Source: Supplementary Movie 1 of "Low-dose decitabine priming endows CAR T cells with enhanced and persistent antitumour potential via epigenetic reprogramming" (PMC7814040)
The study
The authors make human T cells carrying a chimeric antigen receptor (CAR) against CD19, culture them with or without a brief low dose of decitabine, a DNA methyltransferase inhibitor, and compare how they act against CD19-positive tumour cells in culture and in mice.

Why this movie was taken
It is the untreated arm (CAR T cells without decitabine) of a paired killing test with few effectors; Movie 2 is the decitabine-treated arm. CAR T cells are mixed with Raji cells (human Burkitt lymphoma line) at 1 CAR T cell to 30 Raji cells. Single panel, phase contrast plus fluorescence, IncuCyte at 37°C. Green: labelled CAR T cells. Red: cells counted as dead (the dye is given as Yoyo3 in one place, Annexin V Red in another). Raji cells have no stated colour label. Images every 2 h; the text says 64 h, but the printed clock runs from 0 to 3 days. Scale bar 400 µm; field about 1.46 × 1.03 mm.

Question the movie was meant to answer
At this low ratio, how do the numbers and appearance of tumour cells, CAR T cells and dead cells change, if at all, over about three days?

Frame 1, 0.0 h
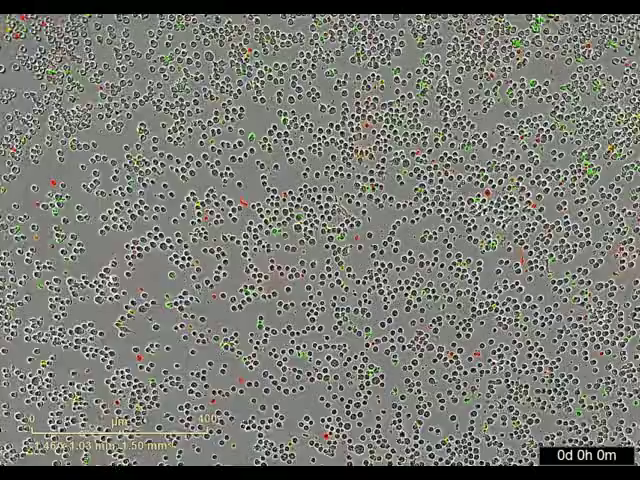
The system is a contest between a growing B-cell lymphoma and a few engineered killers. Raji cells carry CD19 and, in culture, usually double in about a day. A CAR T cell that binds CD19 normally forms a synapse, releases perforin and granzymes that drive the target into apoptosis, then detaches to kill again. CAR signalling with co-stimulation also drives the T cell to divide, though persistent antigen can push it toward exhaustion. At 1 to 30, no T cell can clear its share with one kill, so the test is whether serial killing and expansion of untreated CAR T cells can outpace tumour growth.

At the start, the tumour dominates: round, smooth-edged Raji cells, apparently mostly intact, lie singly or in loose, uneven groups with bare substrate between them. Labelled CAR T cells are sparse and scattered, many already beside Raji cells, but contact in a crowded, settled culture does not prove synapse formation. They have not gathered into large clusters. The death dye marks only scattered cells and debris, probably mostly background death from handling rather than CAR killing. Some spots carry both signals, which could mean dying CAR T cells, or simply overlap with dead neighbours.

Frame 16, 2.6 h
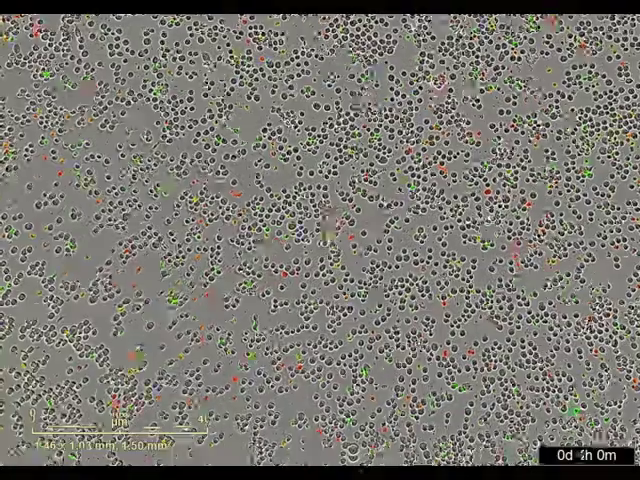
The culture is still in its contact phase: the CAR T cells have had about two hours, enough to find targets and perhaps deliver first hits, but too little for the tumour or the T cells to divide much. Raji cells have changed neighbours and regrouped, yet remain mostly round, smooth-edged and about as numerous, so there is no visible clearance. Their looser groups probably reflect settling and drift rather than growth.

Death-dye spots are about twice as frequent at 2 h as at 0 h, many of them small and some overlapping the CAR T label. The CAR T label rises in the same proportion, and T cells cannot have doubled in two hours, so cells settling into focus or a sharper image explain most of both rises; early kills, dying T cells or late dye uptake after handling may add a little. Several brighter dead bodies and a streak of debris persist where they were, so part of the signal predates the assay. CAR T cells stay scattered, singly or in small groups among Raji cells.

The clock is just changing from 2 h to 4 h, and blank patches in this blended frame are compression, not lysed cells.

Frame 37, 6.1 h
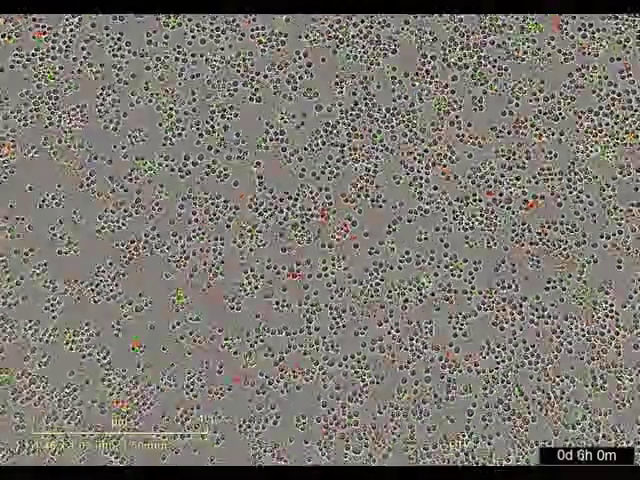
The tumour still holds its ground at 6 h: Raji cells remain dense, round and mostly intact, with no cleared zones around CAR T cells. That does not mean the CAR T cells are idle. If each had already killed three targets, only about a tenth of the tumour would be gone, and a day-long doubling time could replace that loss by now.

Raji cells have kept changing neighbours and now sit in somewhat tighter small groups with more bare substrate between them. B-lymphoma lines often clump through adhesion molecules such as LFA-1 and ICAM-1, so this is probably self-adhesion plus drift; T cell-driven clustering is possible but not shown, as no large CAR T-centred aggregate has formed.

A few bright dead bodies persist, and one near the centre, faint at 2 to 4 h, stands out by 6 h within a Raji group, which could be an early kill or a dying T cell. No wider wave of death is visible. Death-dye and CAR T spots have both become much rarer since 2 h; compression smears the two labels together, so this is neither cell loss nor proof that early killing was absent.

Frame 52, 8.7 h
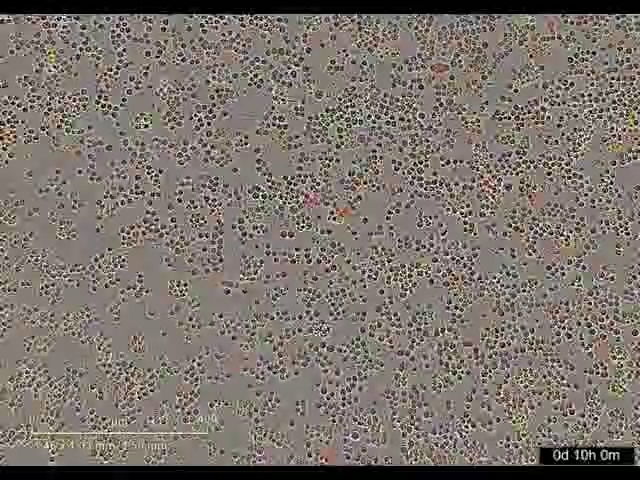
By 10 h on the printed clock, the tumour population is still holding: Raji cells remain abundant and mostly round, and no gap has opened that can be tied to CAR T cells. Any killing so far is either too slow to see or is being offset by division. By 10 h, Raji cells with a day-long cycle could have grown by roughly a third, yet the field is not clearly denser. That could reflect a lag after plating, slow growth or some balancing loss, and this view cannot separate them.

Raji cells continue to regroup, without forming large aggregates. They look slightly smaller and harder-edged everywhere at once, which suggests focus or compression rather than apoptotic shrinkage.

The CAR T label shows no expansion, as expected if these cells are still preparing for division; activated T cells often need about a day before their first division. Death-dye patches remain few, with no sustained rise, though compression blurs both labels too much to exclude scattered kills.

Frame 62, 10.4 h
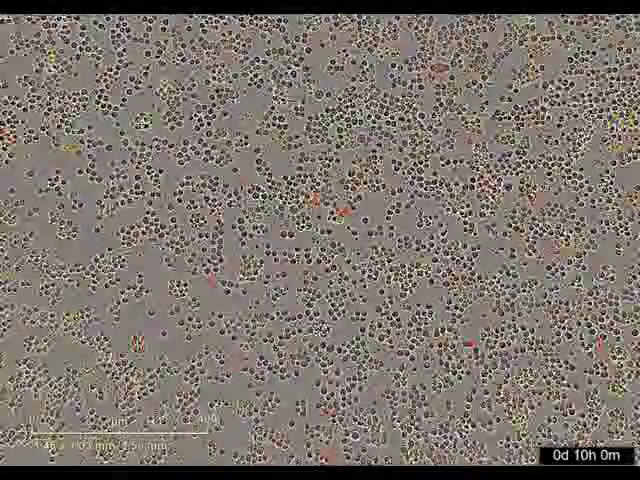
The culture has not moved on: the clock still reads 10 h and the Raji cells keep the same positions and neighbours, so this is the same imaging time point, now more cleanly rendered. Death-dye spots that look newly bright or sharper are therefore not deaths occurring over this interval.

The clearer view does refine the 10 h picture. Several patches that were blurred before resolve into compact dead bodies, so the previous note may have slightly undercounted them. They remain few and scattered among abundant, round Raji cells, without an obvious halo of death around CAR T cells. That fits sporadic kills mixed with background death, but the image cannot assign a cause to any one body. Some spots still lie close to or overlap CAR T label, so dying T cells remain possible. Neither tumour clearance nor CAR T expansion is evident at this time point.

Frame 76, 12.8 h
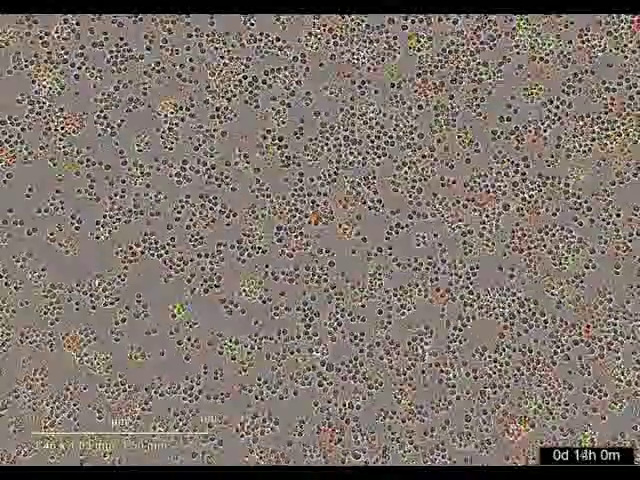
The tumour is still holding or slightly gaining as the clock passes from 12 to 14 h, with no visible sign that CAR T cells are clearing it. Raji cells remain abundant and mostly round, and one broad group near the field centre looks somewhat more closely packed, probably through a mix of division and self-adhesion. The wide gaps elsewhere persist, so a real rise in cell number is not established.

Several dead bodies, including those beside that group, keep their spacing from one another; the whole field shifted between 10 and 12 h, so their common displacement is not migration. Their persistence means that much of the death signal is carried over rather than new. A few other death-dye spots come and go, with no spreading zone of death.

CAR T cells remain scattered and sparse, without a growing cluster. Activation and occasional kills may be under way, but compression spreads both labels into broad patches, which should not be counted as cells.

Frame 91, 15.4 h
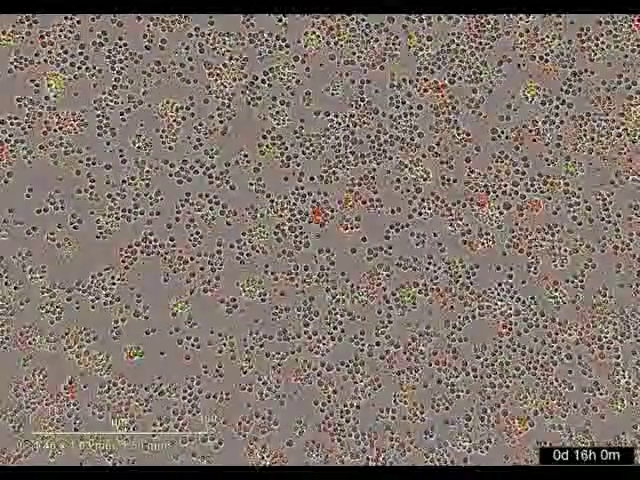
The tumour is still not being cleared at 16 h: Raji cells remain abundant, round and smooth-edged, and their small groups keep loosening and re-forming. The central group has not tightened further, so its closer packing at 12.8 h is better explained by reversible regrouping than by a local burst of division. Net growth remains unproven too, since the bare gaps are largely still there.

Death-dye signal is somewhat more noticeable among Raji cells right of centre, where a few patches stand out at the new time point. Scattered CAR T kills would fit, as several hours can separate the lethal hit from dye labelling, but background death fits as well. The long-lived central dead body brightened while the clock still read 14 h, so brightness alone cannot date a death here.

CAR T label appears in some new places and fades in others, compatible with crawling cells but too compressed to track. No growing CAR T cluster or sustained increase shows that expansion has begun.

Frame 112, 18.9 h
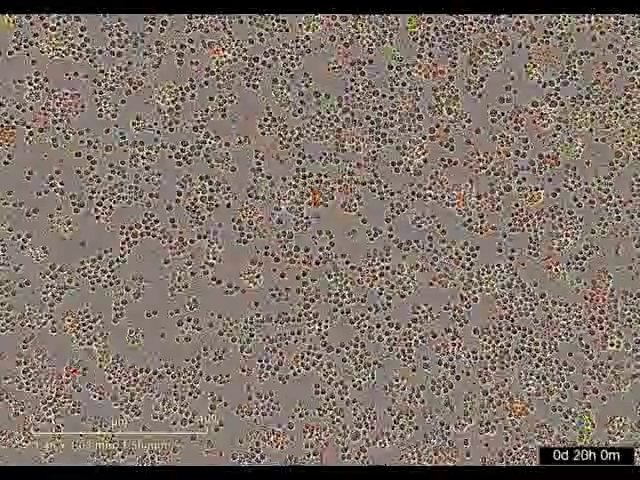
The tumour is holding its ground and probably gaining slightly by 20 h. Raji cells stay round and abundant, and their groups look somewhat fuller in the central and right-hand parts of the culture, while wide bare areas persist on the left. Division probably contributes, but regrouping could fill gaps too. Unrestrained day-long doubling would have raised cell number by nearly 80% by now, and no rise that large is obvious, so growth may be slow, lagging after plating, or partly offset by death.

The extra death-dye signal right of centre at 15.4 h has not become a spreading kill zone: a couple of compact dead bodies remain there, among Raji cells that still look intact. Elsewhere the long-lived central and lower-left bodies persist, so much of the signal is still old death.

CAR T cells remain scattered. Their label weakens at several sites on the left and brightens at one lower-right site, which could reflect movement or compression, but there is no sustained expansion or growing cluster. Some may be near their first division, which this view would not resolve.

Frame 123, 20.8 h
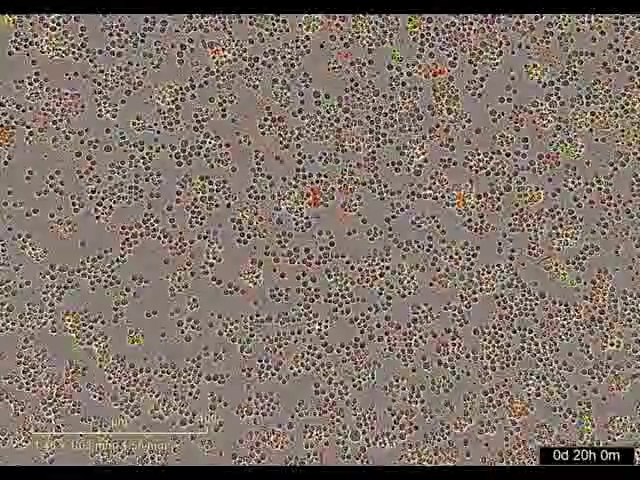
The culture has not advanced: the clock still reads 20 h, and the Raji cells keep the same positions and neighbours. The label changes therefore come from a cleaner rendering of one time point, not from deaths or T-cell movement.

The clearer view corrects the last note in two places. The CAR T label that seemed to weaken on the left is visible again beside Raji groups at lower left, while the lower-right site is less prominent, so neither change was evidence of movement. The lower-left dead body no longer stands out, so its apparent persistence at 20 h was probably carried over from an earlier image. The central dead bodies remain, and a compact one is now clear among Raji cells at upper right.

The tumour is still abundant, round and largely intact nearly a day in. Dead cells and CAR T cells remain scattered, with no sign of clearance or expansion. Isolated kills are possible, but mixed label at the right edge cannot separate a T cell touching a dead target from a dying T cell.

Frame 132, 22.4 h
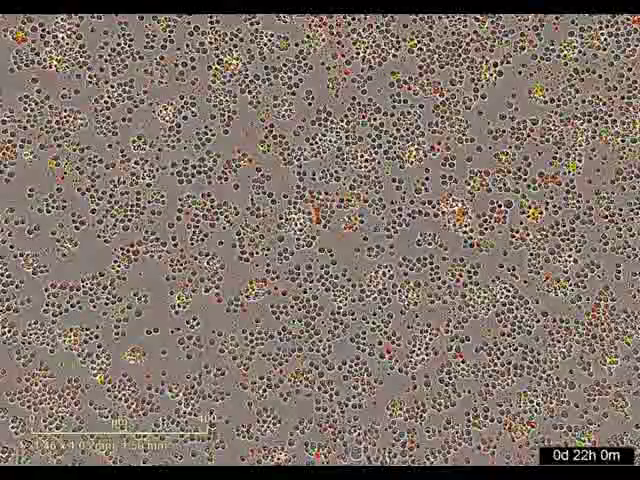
The tumour is still close-packed and mostly intact at 22 h, while several CAR T cells, or small groups of them, appear to be staying at the same sites among it. The whole field shifted together between 20 and 22 h. Once that is allowed for, CAR T label on the right and at lower left is still beside roughly the same Raji groups, and the central and right-hand dead bodies are also in place. T cells often stop crawling when they bind antigen, so prolonged engagement is plausible, but trapping in clumps or dying T cells with mixed label would look similar.

More small CAR T and death-dye spots are visible, yet many sharpen while the clock stays at 22 h, so they do not establish expansion or a burst of killing. The bare area at upper right looks slightly wider, but without a ring of dead cells it is better read as Raji regrouping than clearance. Any kills remain too scattered to dent the tumour.

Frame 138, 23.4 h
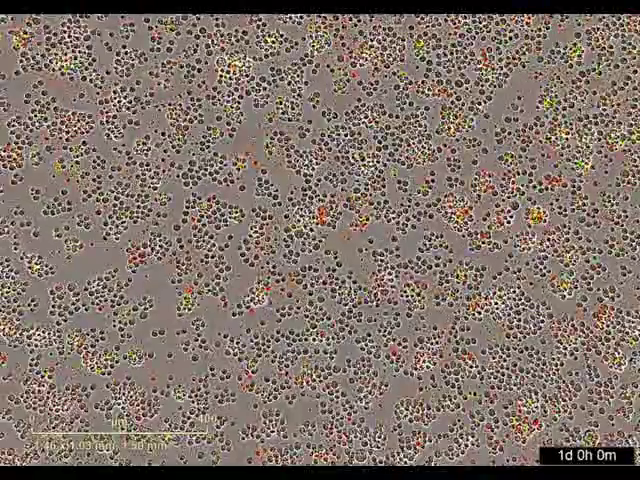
At 24 h, CAR T cells and dead cells lie together in a few small, tight knots within a tumour that is still abundant, mostly round and slightly denser than at 20 h. Right of centre, two Raji groups keep their place and their mixed label, one of them with more death-dye signal beside it than at 22 h. Nearer the upper right, a Raji group that already held faint CAR T label now shows compact mixed label. Lasting engagement is therefore plausible, and local killing possible.

A burst of killing is not shown. Death-dye and CAR T spots became more frequent together, across the whole field, and part of that gain came while the clock still read 22 h, so sharper rendering explains most of it. Dying CAR T cells would also give mixed label.

The knots could also be activated T cells adhering to Raji cells, perhaps with first divisions under way, but CAR T cells cannot be counted inside them. No bare zone is opening around them, and the older central dead body persists. Any killing remains local rather than tumour-wide.

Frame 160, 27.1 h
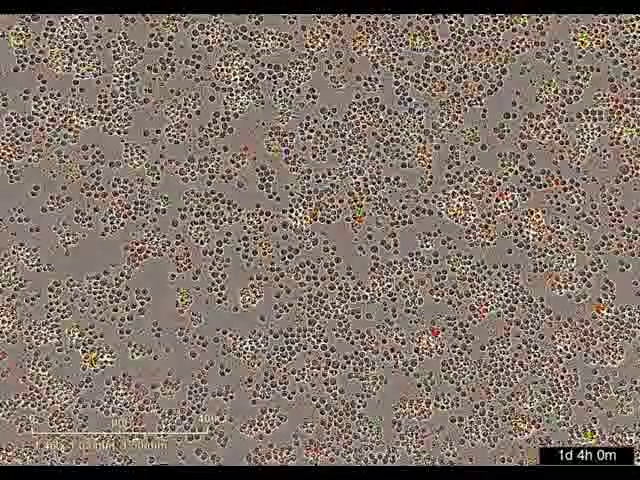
The tumour is still gaining or at least holding at 28 h, and the tight knots where CAR T cells and death coincided have persisted without becoming clearance zones. After allowing for a small whole-field shift, the central pair and the two right of centre keep their spacing over four hours, with mixed label still present. They differ in history. The left member of the central pair is the old central dead body, which has carried death dye since about 6 h and gained clear CAR T label only recently, so T cells gathering at an old corpse would explain it without a new kill. For the others, stability strengthens the case for lasting contact, although dying CAR T cells trapped in clumps would also stay put. Raji cells beside them remain mostly round and packed, so any local killing is slow or refilled by division and drift.

Raji groups look somewhat fuller in the central and lower-right parts, while bare areas persist on the left, which fits modest net growth.

The upper-right knot remains but its label is fainter. Both labels weaken across the field through compression, so this is not loss of cells; equally, the stronger death signal at 24 h has not built into a sustained rise. CAR T expansion is still not evident.

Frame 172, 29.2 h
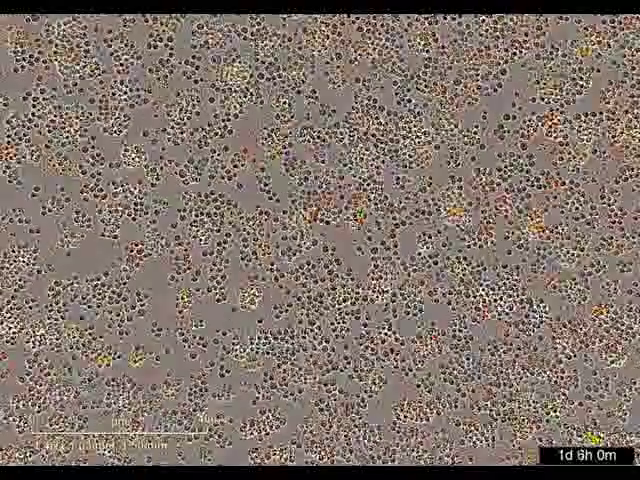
The tumour remains abundant and mostly round as the clock reaches about 30 h, and the CAR T cells are most visible at the same few contact sites. The central pair of mixed-label knots and the two right of centre have hardly moved. The right-hand knot has held mixed label for about 12 hours, and the left member of the central pair has held death dye for about a day. In other work, CD28-based CAR T cells loosen from their targets by about 40 min while 4-1BB-based ones hold on longer [PMC11721525], so a stay of many hours could mean serial killing within a clump or slow release. It fits equally well with stalled or dying CAR T cells, or with old corpses held among Raji cells, and for that central site the old corpse is likeliest. No clearing surrounds the knots, so any kills remain outpaced or replaced.

At lower left, mixed label now appears at two neighbouring sites instead of mainly one, which could be crawling or an early division, but compression prevents counting. A dead body at lower right has shrunk to a dim point, possibly through breakdown; the general fading of label and harder-edged Raji cells are compression effects. Neither clearance nor CAR T expansion is established.

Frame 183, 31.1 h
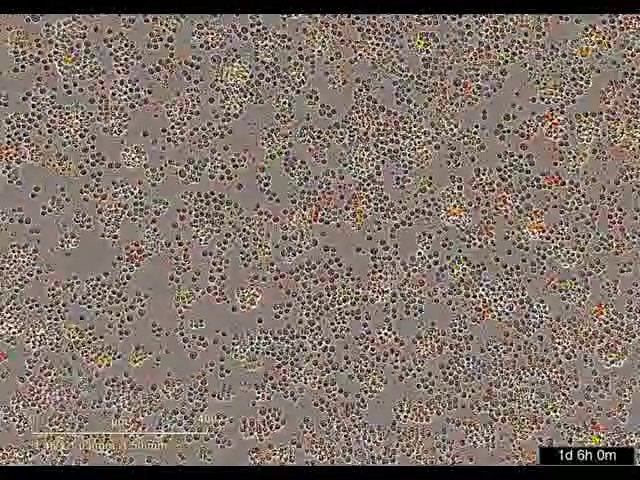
The culture has not moved on: the clock still reads 30 h and the Raji cells keep their positions and neighbours. The label changes come from a cleaner rendering of one time point, so newly bright spots are not fresh kills or new CAR T cells.

The clearer view shows CAR T cells more widely spread than a few contact sites. Besides the lasting knots, compact CAR T label now stands out among Raji cells at upper left, upper centre and right of centre. Both lower-left sites remain, but crawling and division are still indistinguishable. The compact death-dye signal just above the right-hand knot is clearer too, but it has sat in that place since about 18 h, with CAR T label close by at several times; it is a long-lived corpse or small group of them, whose cause the images cannot give. The dim lower-right body no longer stands out, so its apparent shrinkage is weak evidence of breakdown.

Raji cells remain abundant and round around these sites, with neither clearance nor CAR T expansion established.

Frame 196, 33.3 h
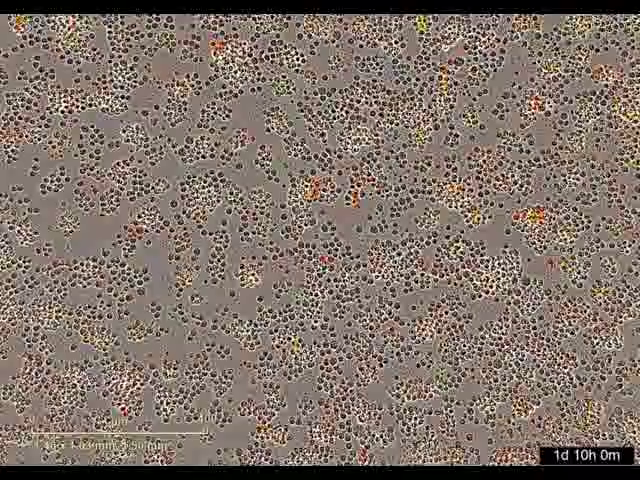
At 34 h, one CAR T site gives a firm sign of fresh local death, although the tumour as a whole is not shrinking. A Raji group at upper centre-left that showed mainly CAR T label at 30 h gained death-dye signal along one edge by 32 h, and a bright compact patch there by 34 h. A build-up across successive time points is better evidence of fresh local death than the earlier single-image changes. Once the whole-field shift is allowed for, the central pair persists too, and the long-lived knot on the right now carries compact death signal beside its CAR T label. One local kill at each site would be enough to explain this; serial killing is not shown, dying CAR T cells remain possible, and cleaner rendering may exaggerate the brightness.

Raji cells remain abundant and round, many in tighter, smooth-edged clumps, which fits self-adhesion plus division. No bare zone surrounds the knots, so any killing is probably being replaced locally. CAR T label is still scattered, without clear expansion.

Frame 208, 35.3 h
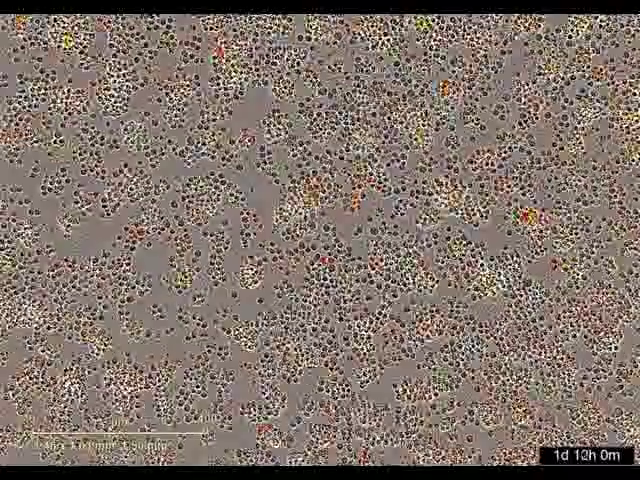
At 36 h the tumour is still holding against local killing, and CAR T cells remain beside dead cells at a few long-lived sites. The central pair has kept its place with mixed label since about 24 h, but the left member has carried death dye since about 6 h, before clear CAR T label appeared there, so it looks more like an old corpse with T cells beside it than a site of continuing kills. At the right-hand knot and the upper centre-left group, CAR T label now appears next to compact death-dye signal as well as overlapping it. That leans slightly toward T cells touching dead targets rather than dying themselves, but colour smearing at this image change makes it weak evidence.

The death at upper centre-left has persisted without spreading, as occasional kills or a lingering corpse would. Death-dye patches at upper right and lower left have faded, so the closer link between death and CAR T sites at 34 h has not broadened; drift, breakdown or compression could explain the loss.

Raji cells remain abundant and mostly round, their clumps somewhat looser through regrouping. Neither clearance nor CAR T expansion is evident.

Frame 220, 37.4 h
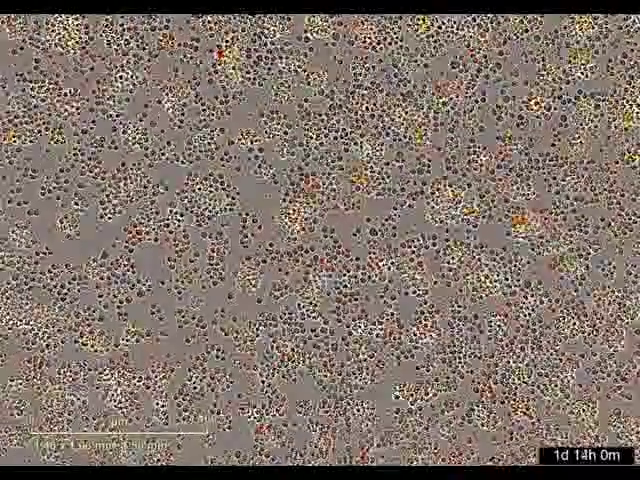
The tumour is still withstanding local killing at 38 h, and the contact sites where CAR T cells and death coincide are long-lived but not spreading. The death signal at upper centre-left has now lasted about six hours since its build-up, as a compact body beside a Raji clump that also carries CAR T label. One early kill whose corpse lingers would explain this as well as repeated killing there. At the right-hand knot, the labels that lay side by side at 36 h now mostly overlap, so the lean toward T cells touching dead targets weakens and dying CAR T cells regain weight.

The central pair has changed shape and spread, probably as Raji cells and attached T cells rearranged. Small mixed-label spots near the right-of-centre clump emerged partly while the clock still read 36 h, so they do not establish expansion. Raji cells remain abundant and round; the gap below the central pair has widened slightly without a rim of dead cells, which fits regrouping better than clearance.

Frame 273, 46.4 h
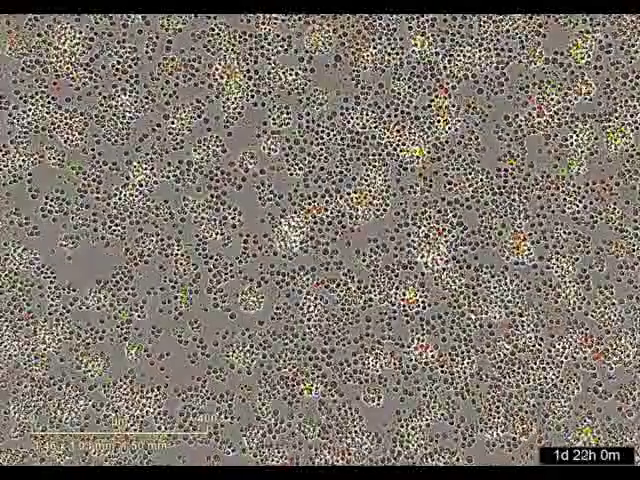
At 46 h the tumour is outgrowing local killing: Raji cells visible in the plane are about a sixth more numerous than at 38 h, filling much of the centre and right, and several clumps have become brighter and more crowded, probably as dividing cells stay stuck together and pile up. The gap on the left persists without a rim of dead cells, so it still reads as regrouping.

CAR T contact sites endure but do not become clearance zones. The right-hand knot keeps its mixed label through every time point. At the clump to its left, a compact death signal appears on one edge by 42 h and is weaker by 46 h, while intact Raji cells still crowd around it: probably an isolated kill, or a dying T cell. The upper centre-left corpse is bright at 40 h, weaker at 42 and 44 h and gone by 46 h, while its clump and CAR T label remain, favouring one corpse that lingered for about 12 hours and then broke down over repeated killing there.

CAR T label now appears at more small sites, including on the left. This could be early expansion or dispersal, but sharper rendering contributes and no large cluster has formed.

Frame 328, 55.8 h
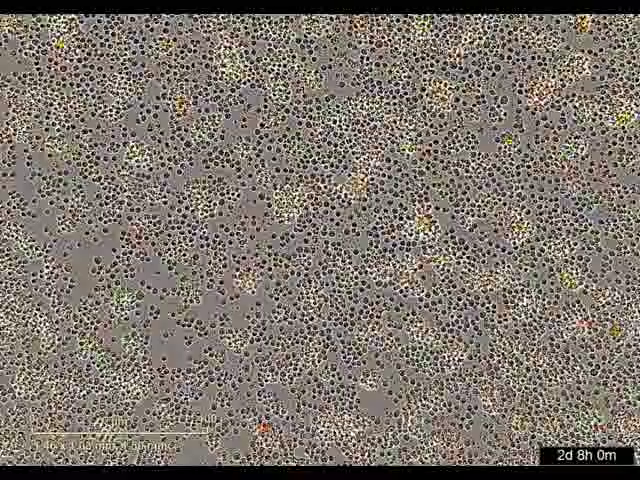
The tumour keeps outgrowing the CAR T cells through 56 h. Raji cells now form a nearly continuous, crowded layer across the centre and right, and the large gap on the left has broken into smaller ones. Division is the likeliest driver, while loosening clumps help fill space. Unrestrained day-long doubling would give about fivefold growth by now, but piled-up cells prevent judging whether killing has slowed it.

CAR T cells and death remain coupled at a few sites. The right-hand knot and an upper right-of-centre group keep mixed label throughout, and the clump left of the right-hand knot carries it at every time point from 48 h. That makes my earlier "isolated kill" there too narrow: repeated killing or persistent dying T cells fit better. Death signal also broadens in a group nearer the upper right. Crowded, intact Raji cells surround all of them, so any losses are replaced locally.

The extra CAR T sites seen at 46 h have not built into larger clusters, which weakens the case for expansion, though compression hides faint cells.

